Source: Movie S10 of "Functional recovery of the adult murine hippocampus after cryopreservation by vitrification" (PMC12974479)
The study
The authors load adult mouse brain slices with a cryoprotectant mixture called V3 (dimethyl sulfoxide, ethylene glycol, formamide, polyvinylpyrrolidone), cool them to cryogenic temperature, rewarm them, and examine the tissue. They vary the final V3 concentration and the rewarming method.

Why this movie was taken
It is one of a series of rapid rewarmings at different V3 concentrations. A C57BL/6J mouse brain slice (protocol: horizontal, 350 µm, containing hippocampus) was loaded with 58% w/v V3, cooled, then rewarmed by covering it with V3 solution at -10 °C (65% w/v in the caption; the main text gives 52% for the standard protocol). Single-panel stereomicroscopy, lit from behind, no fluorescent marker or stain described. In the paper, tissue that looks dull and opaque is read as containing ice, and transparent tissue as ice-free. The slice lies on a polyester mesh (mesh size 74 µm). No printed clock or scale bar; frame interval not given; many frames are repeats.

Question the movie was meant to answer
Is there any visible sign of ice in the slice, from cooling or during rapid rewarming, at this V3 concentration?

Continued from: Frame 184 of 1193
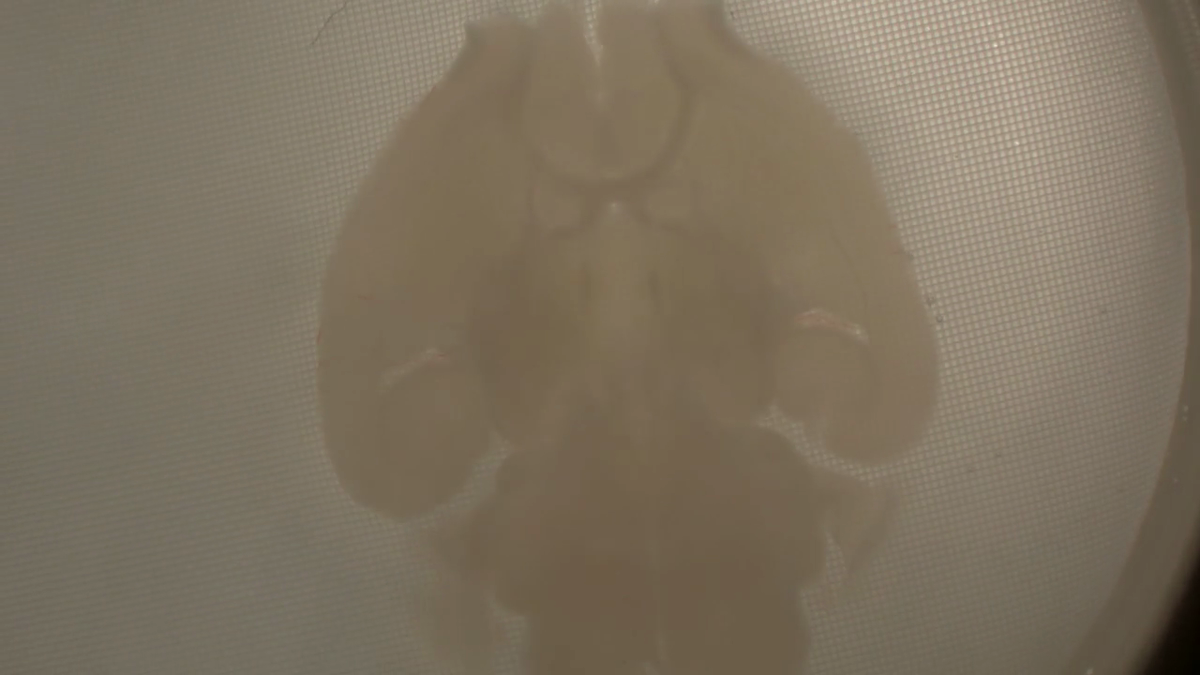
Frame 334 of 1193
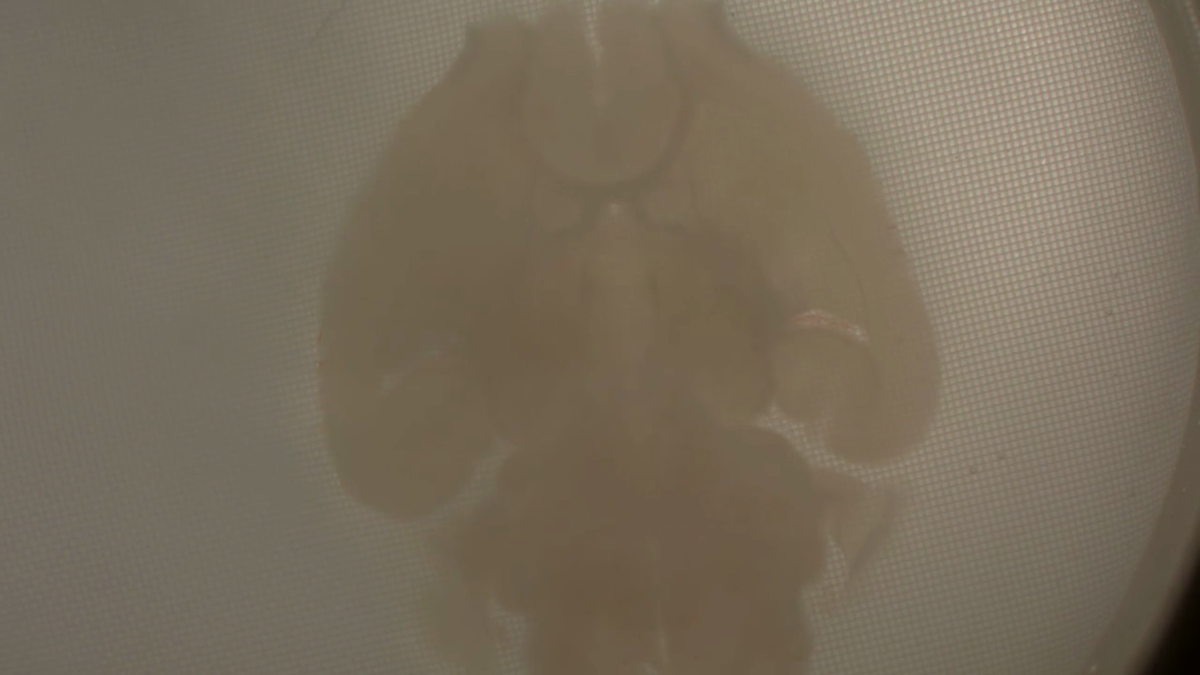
The warming slice probably stays free of visible ice, although one hemisphere has become harder to judge. In the clearer hemisphere, the hippocampus keeps its curled outline, the reddish material in its ventricular slit stays distinct, and a fine line, probably a fibre tract, still shows in the lateral cortex. No opaque patch grows there.

The opposite hippocampus and thalamus lose contrast, but the haze also blurs the bare mesh beside them and varies: that slit fades, sharpens again, then fades once more. Ice growing inside tissue should follow the anatomy and would not keep clearing and returning. Drifting cold vapour above the dish or unevenly mixed V3 is therefore more likely, though fine ice beneath the haze cannot be excluded.

The thalamic patch in the clear hemisphere persists without spreading, which weakens the warning raised by its slight darkening earlier and still fits myelinated fibres. Two specks beside the lateral cortex disappear; they were probably bubbles. Without a temperature reading, I cannot tell whether the tissue has passed its range of ice growth.

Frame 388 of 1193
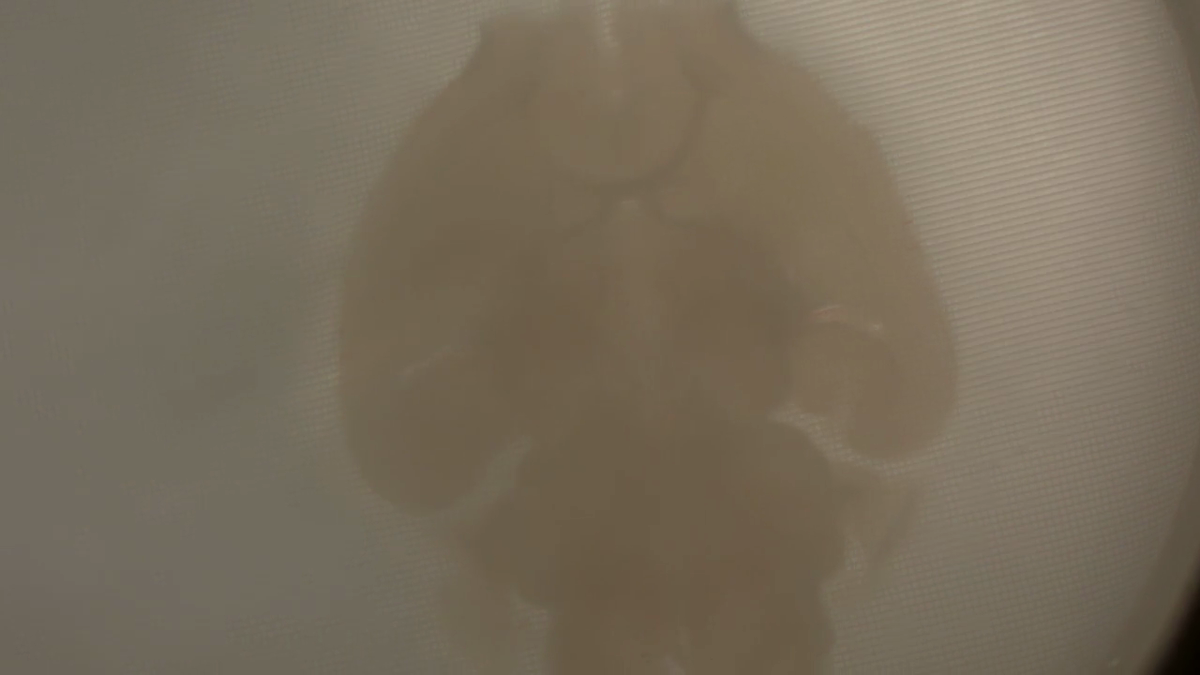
The slice still shows no ice growing inside it, and the haze over one hemisphere now looks more clearly like something outside the tissue. Pale wisps drift over the bare mesh beside the lateral cortex, which clears in changing patches while the nearby ventricular slit fades and sharpens again. Ice in the tissue would stay fixed to the anatomy, so cold vapour or unevenly mixed V3 remains the likelier cause. The hazy hippocampus and cortex keep their outlines, and no opaque patch persists there.

The thalamic duskiness shows on both sides without spreading, which still fits myelinated fibres. At the end, the whole slice shifts sideways and loses fine detail. The mesh smears along the same direction, so this is probably motion of the dish or mesh, and the softened slits and the lost cortical line should not be read as ice clouding the tissue. The thalamus also looks a little darker, but that needs checking in a steady view.

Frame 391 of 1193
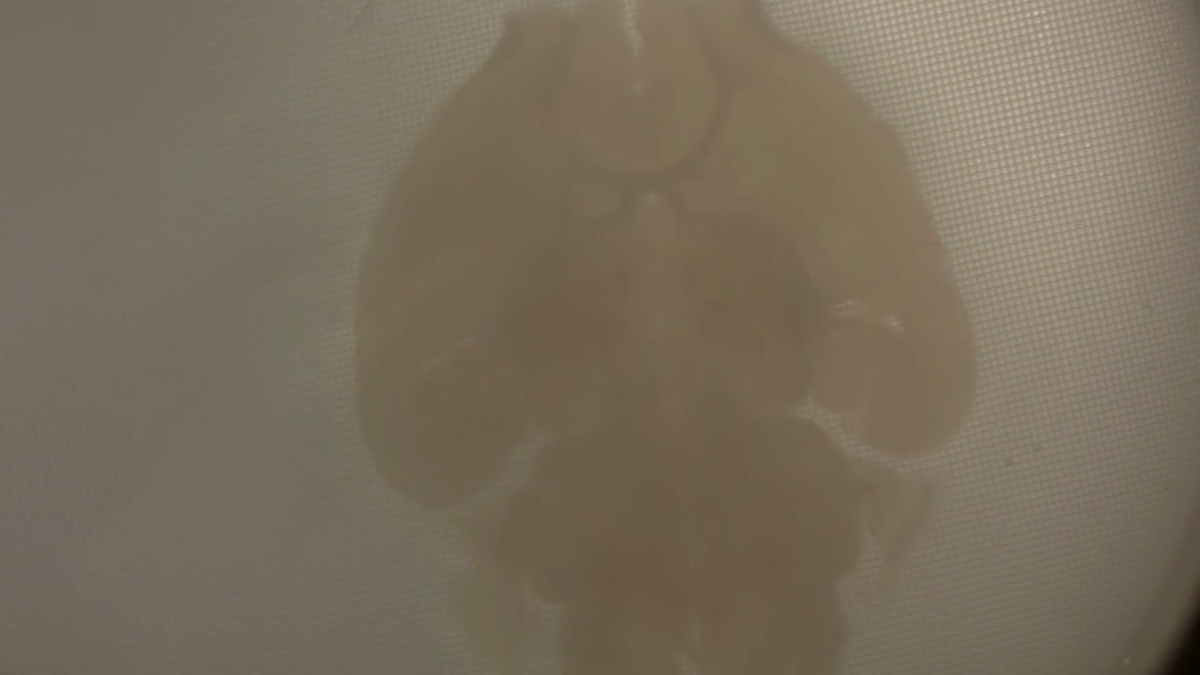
The slice comes through the jolt with its structure intact and still shows no ice growing inside it. In a steadier view, the clearer hemisphere regains its sharp ventricular slit with reddish material, the curled edge of its hippocampus and the faint line in its lateral cortex, probably a fibre tract. Ice that had clouded this tissue would not vanish just as the mesh threads became crisp again, so the earlier loss of detail was motion blur. The slice, mesh and dish rim have shifted together, so the tissue did not visibly slide or tear.

The thalamus stays dusky on both sides without spreading or gaining a sharper border, so the darkening I flagged at the end of the last note is not confirmed; myelinated fibres remain the likelier explanation. The opposite hippocampus is still veiled, as is the bare mesh beside it, so fine ice there cannot be excluded. The tissue is probably still warming, but nothing here gives its temperature.

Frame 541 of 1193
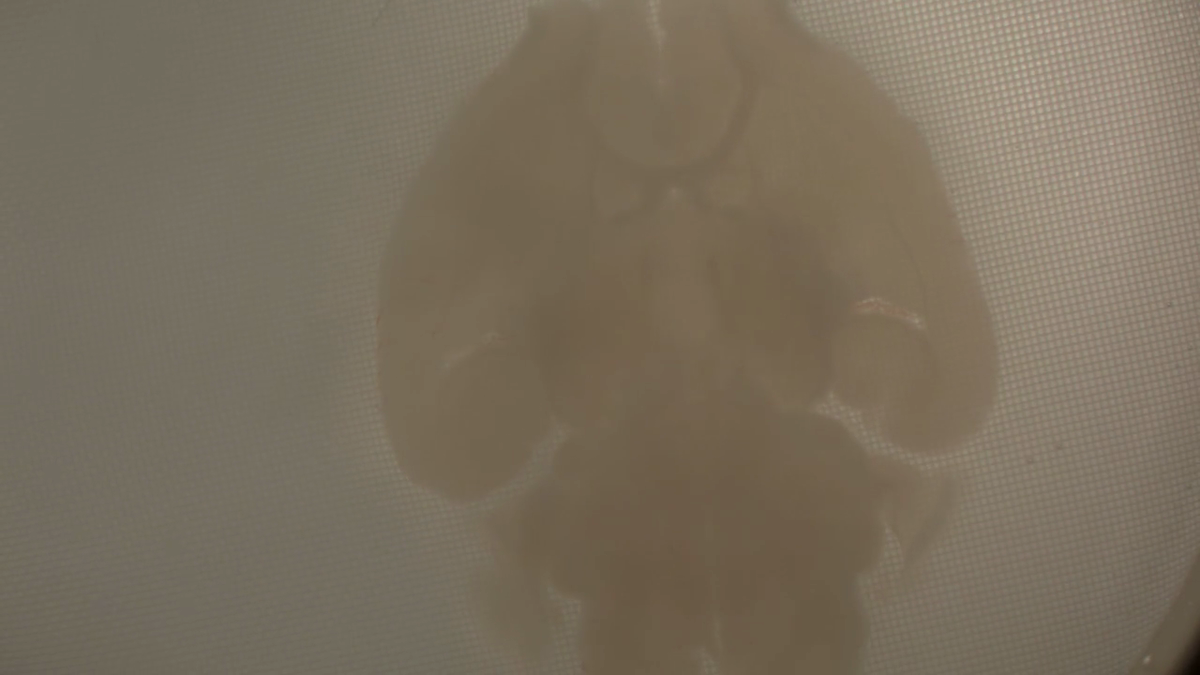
The slice continues without visible ice, and little in it has changed. In the clearer hemisphere the hippocampus keeps its curled edge, its ventricular slit still holds distinct reddish material, and the fine line in the lateral cortex remains traceable. If crystals were growing there as the tissue warmed, they should progressively blur these borders. The veiled hippocampus also keeps its outline, and its slit ends a little plainer, although the mesh beside it stays hazy and fine ice on that side cannot be excluded.

The thalamic duskiness shifts in strength and outline from moment to moment, on both sides, without spreading steadily. Myelinated fibres may explain why the thalamus is dark, but fixed fibres cannot explain the fluctuation; drifting vapour or unevenly mixed V3 above them probably does.

The slice's small sideways shifts follow the mesh and dish, so they are not swelling or shrinkage. This persistence fits tissue that has avoided visible ice growth so far, but its temperature is still unknown.

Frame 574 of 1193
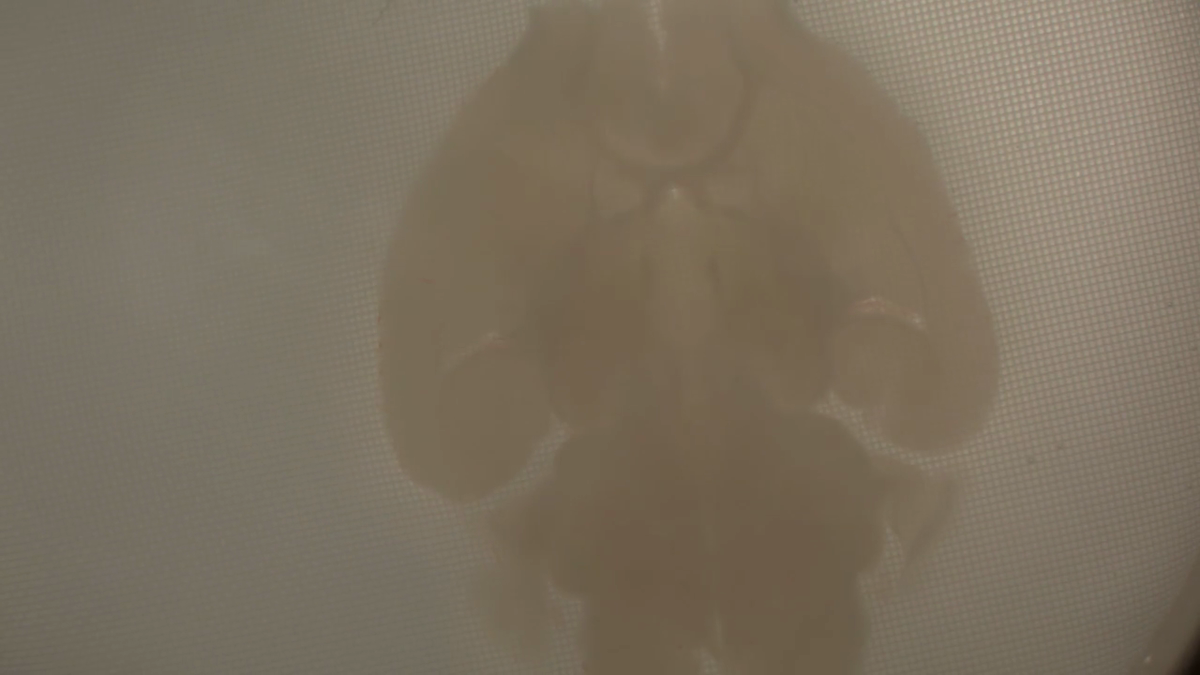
The slice still shows no ice growing inside it, and the movement of the veil over one hemisphere can now be followed across tissue and mesh alike. A dull patch settles over the lateral cortex in front of that ventricular slit, with a soft edge that ignores the cortical anatomy, and within moments it is gone and the cortex looks as before. Ice would have stayed where it formed. By the end the slit shows as a continuous curved line, with the rounded hippocampus behind it.

Over the bare mesh beside that cortex, a bright patch appears, draws out into a streak, drifts backward and fades. Mesh threads show better within it, so it is probably a brief gap in a duller veil. Moving vapour or unevenly mixed V3 fits both the gap and the dull patch; fixed crystals do not.

The paired thalamic duskiness keeps its place and nearly its strength, while the frontal tissue ends slightly duller without a sharp border. That dullness is too brief to call freezing. Fine ice and the tissue's temperature remain unresolved.

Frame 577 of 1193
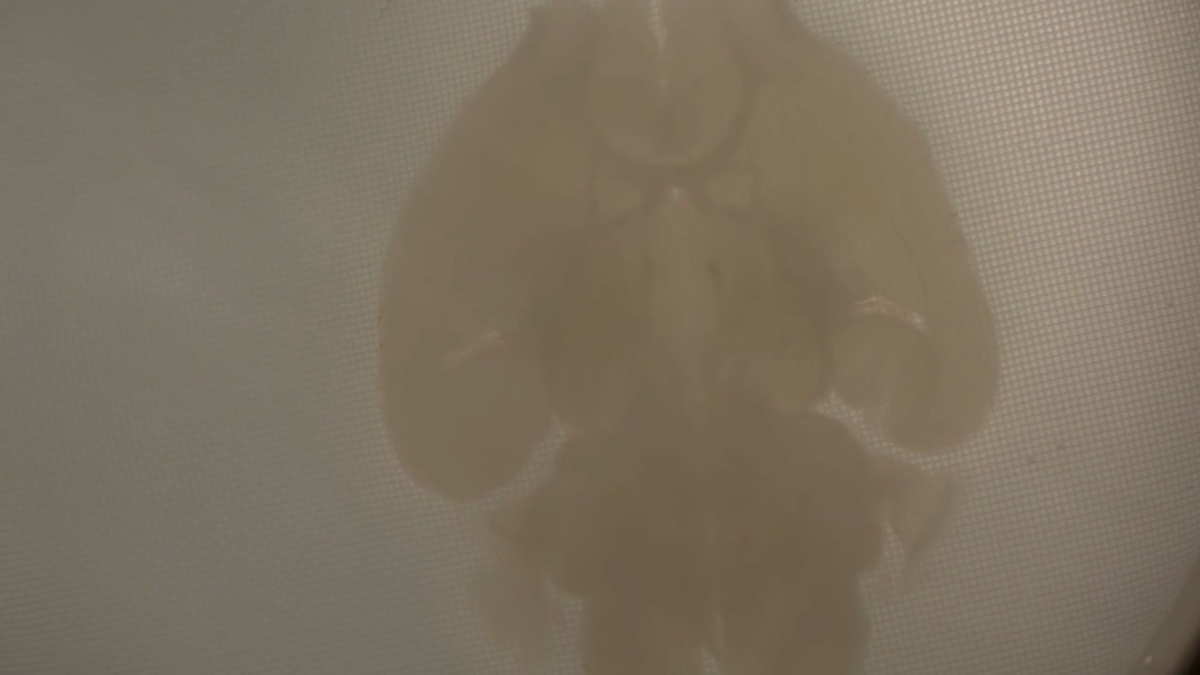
The slice shows its internal anatomy more clearly across both hemispheres, with no ice visible in it. After a slightly duller moment, the commissural band sharpens, the paired pale areas behind it stand out, and both ventricular slits and the curled hippocampal edges regain contrast. The frontal dullness I noted last time lifts, so it was probably part of the passing veil and not early freezing.

This improvement is abrupt, and the mesh beside the clearer hemisphere brightens with it, so thinning vapour or better-mixed V3 explains it more simply than melting ice, although some clearing within the tissue cannot be excluded.

The thalamus becomes more informative: on the clearer side its interior looks paler than the dark border beside the hippocampus. That border probably follows myelinated fibres such as the internal capsule. The broader duskiness around it was already present in the cold slice, so it too is probably tissue; what comes and goes is the veil that changes its contrast. The mesh beside the opposite cortex stays hazy, so fine ice there remains possible.

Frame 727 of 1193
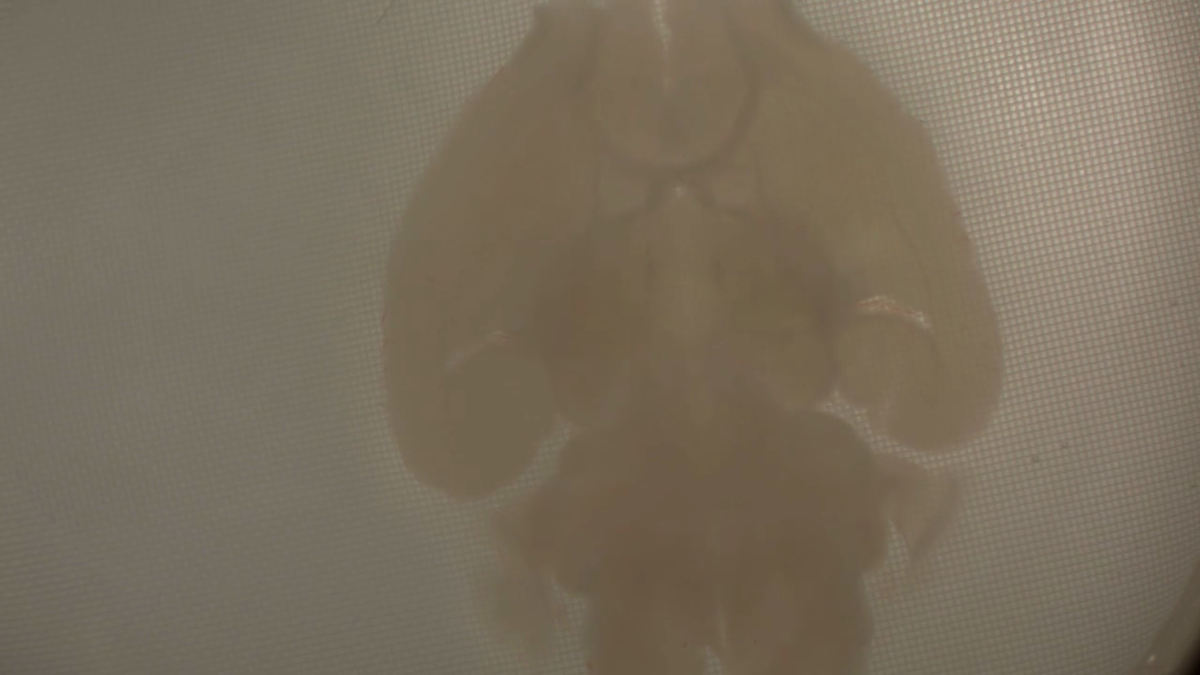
The slice still shows no ice growing inside it, and its clearer view at the start of this interval did not last. The commissural band ends fainter, and the thalamus on the clearer side repeatedly pales to leave a dark border beside the hippocampus, then fills with duskiness again. Ice that had melted should not return and clear several times in the same place. The border's reappearance fits a fixed structure, probably myelinated fibres of the internal capsule, seen through moving vapour or unevenly mixed V3.

The best-seen tissue stays steady: the lateral cortex keeps its fine line, and the hippocampus keeps its curled edge beside a slit with distinct reddish material. The neighbouring mesh ends crisp, so the view there is good enough that coarse, light-scattering ice should show. The opposite hippocampus keeps its outline, but its slit fades in and out under the veil, so fine ice there remains possible. The tissue is probably still warming or nearing the temperature of its bath, though nothing here measures it.

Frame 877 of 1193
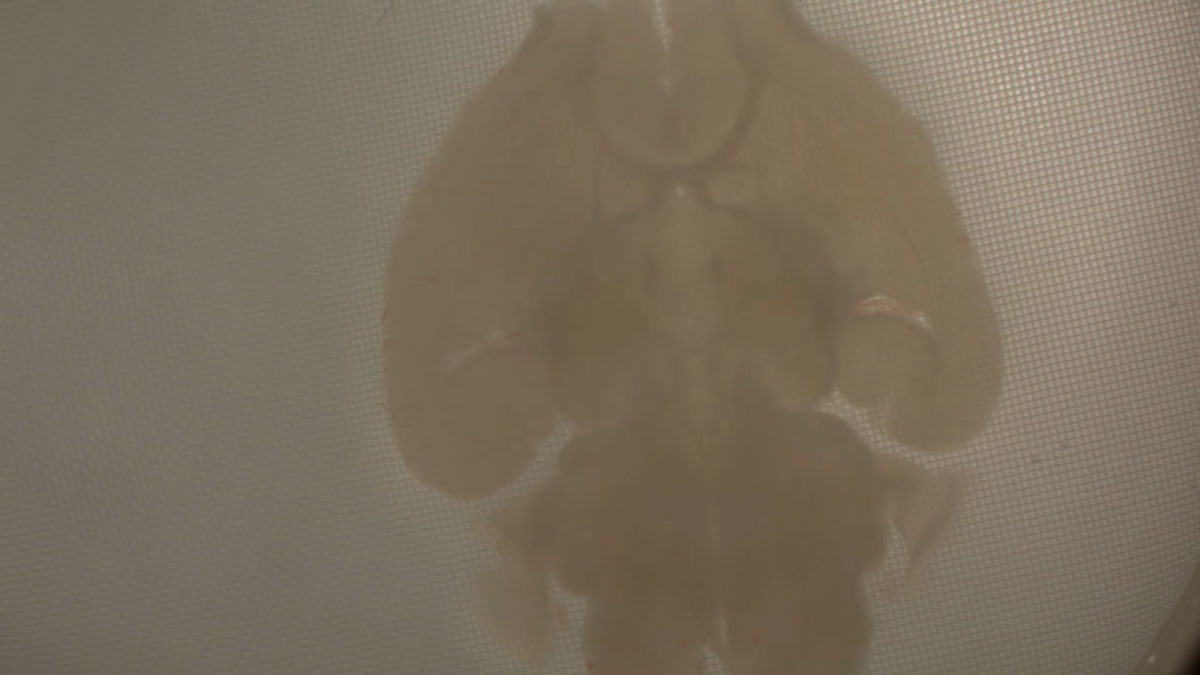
The slice still shows no ice growing inside it, and its deep tissue ends this interval in one of its clearer views. The veil begins to thin more steadily: the bare mesh beside the veiled hemisphere gains about a third in contrast and the slit beside it brightens, with the rounded hippocampus behind it, so coarse ice there looks less likely. As it thins, the paired dark zones between thalamus and hippocampus stand out more strongly against the midline on both sides, though with passing reversals.

This gain could be mistaken for tissue darkening with ice. It happens on both sides together with a clearer mesh, and it brings the zones back toward the contrast they had in the cold, uncovered slice, so fixed myelinated fibres, probably the internal capsule or nearby tracts, seen through less haze explain it better. The midline of the midbrain and brainstem also shows as a finer, more continuous line.

In the clearer hemisphere, cortical line, slit and hippocampal edge hold steady. The mesh beside the opposite cortex is still hazy, so fine ice on that side is not excluded.

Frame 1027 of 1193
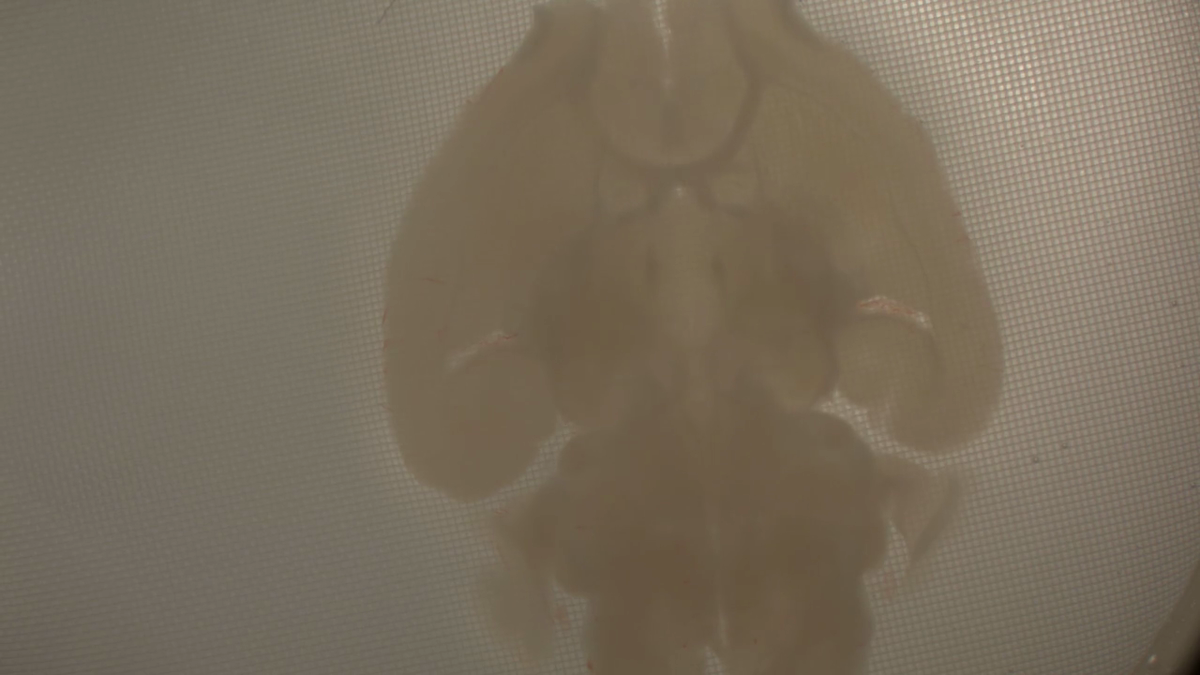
The slice still shows no ice growing inside it, and the veiled hemisphere gives its best evidence yet. Its ventricular slit fades partway through, then ends sharp enough to show reddish material, probably choroid plexus or blood, as in the opposite slit, with the rounded hippocampus intact behind it. Coarse ice there is now unlikely, although haze over the neighbouring mesh still leaves fine ice possible.

Farther forward, the commissural band and the paired pale areas behind it end crisper, and a small dark mark stands out on each side of the midline. Both marks were already present in the cold slice. Their position just behind the commissure fits the columns of the fornix, which in mice descend toward the hypothalamus behind the anterior commissure (PMC6712910). The dusky zones beside the hippocampus also end slightly stronger on the two sides together, with no new border, as the mesh grows clearer. A thinning veil restoring the contrast of fixed fibre tracts explains this better than tissue freezing.

In the clearer hemisphere, the cortical line, slit and hippocampal edge hold steady. That persistence argues against slow, coarse ice growth there, but gives no temperature and says nothing about cell survival.

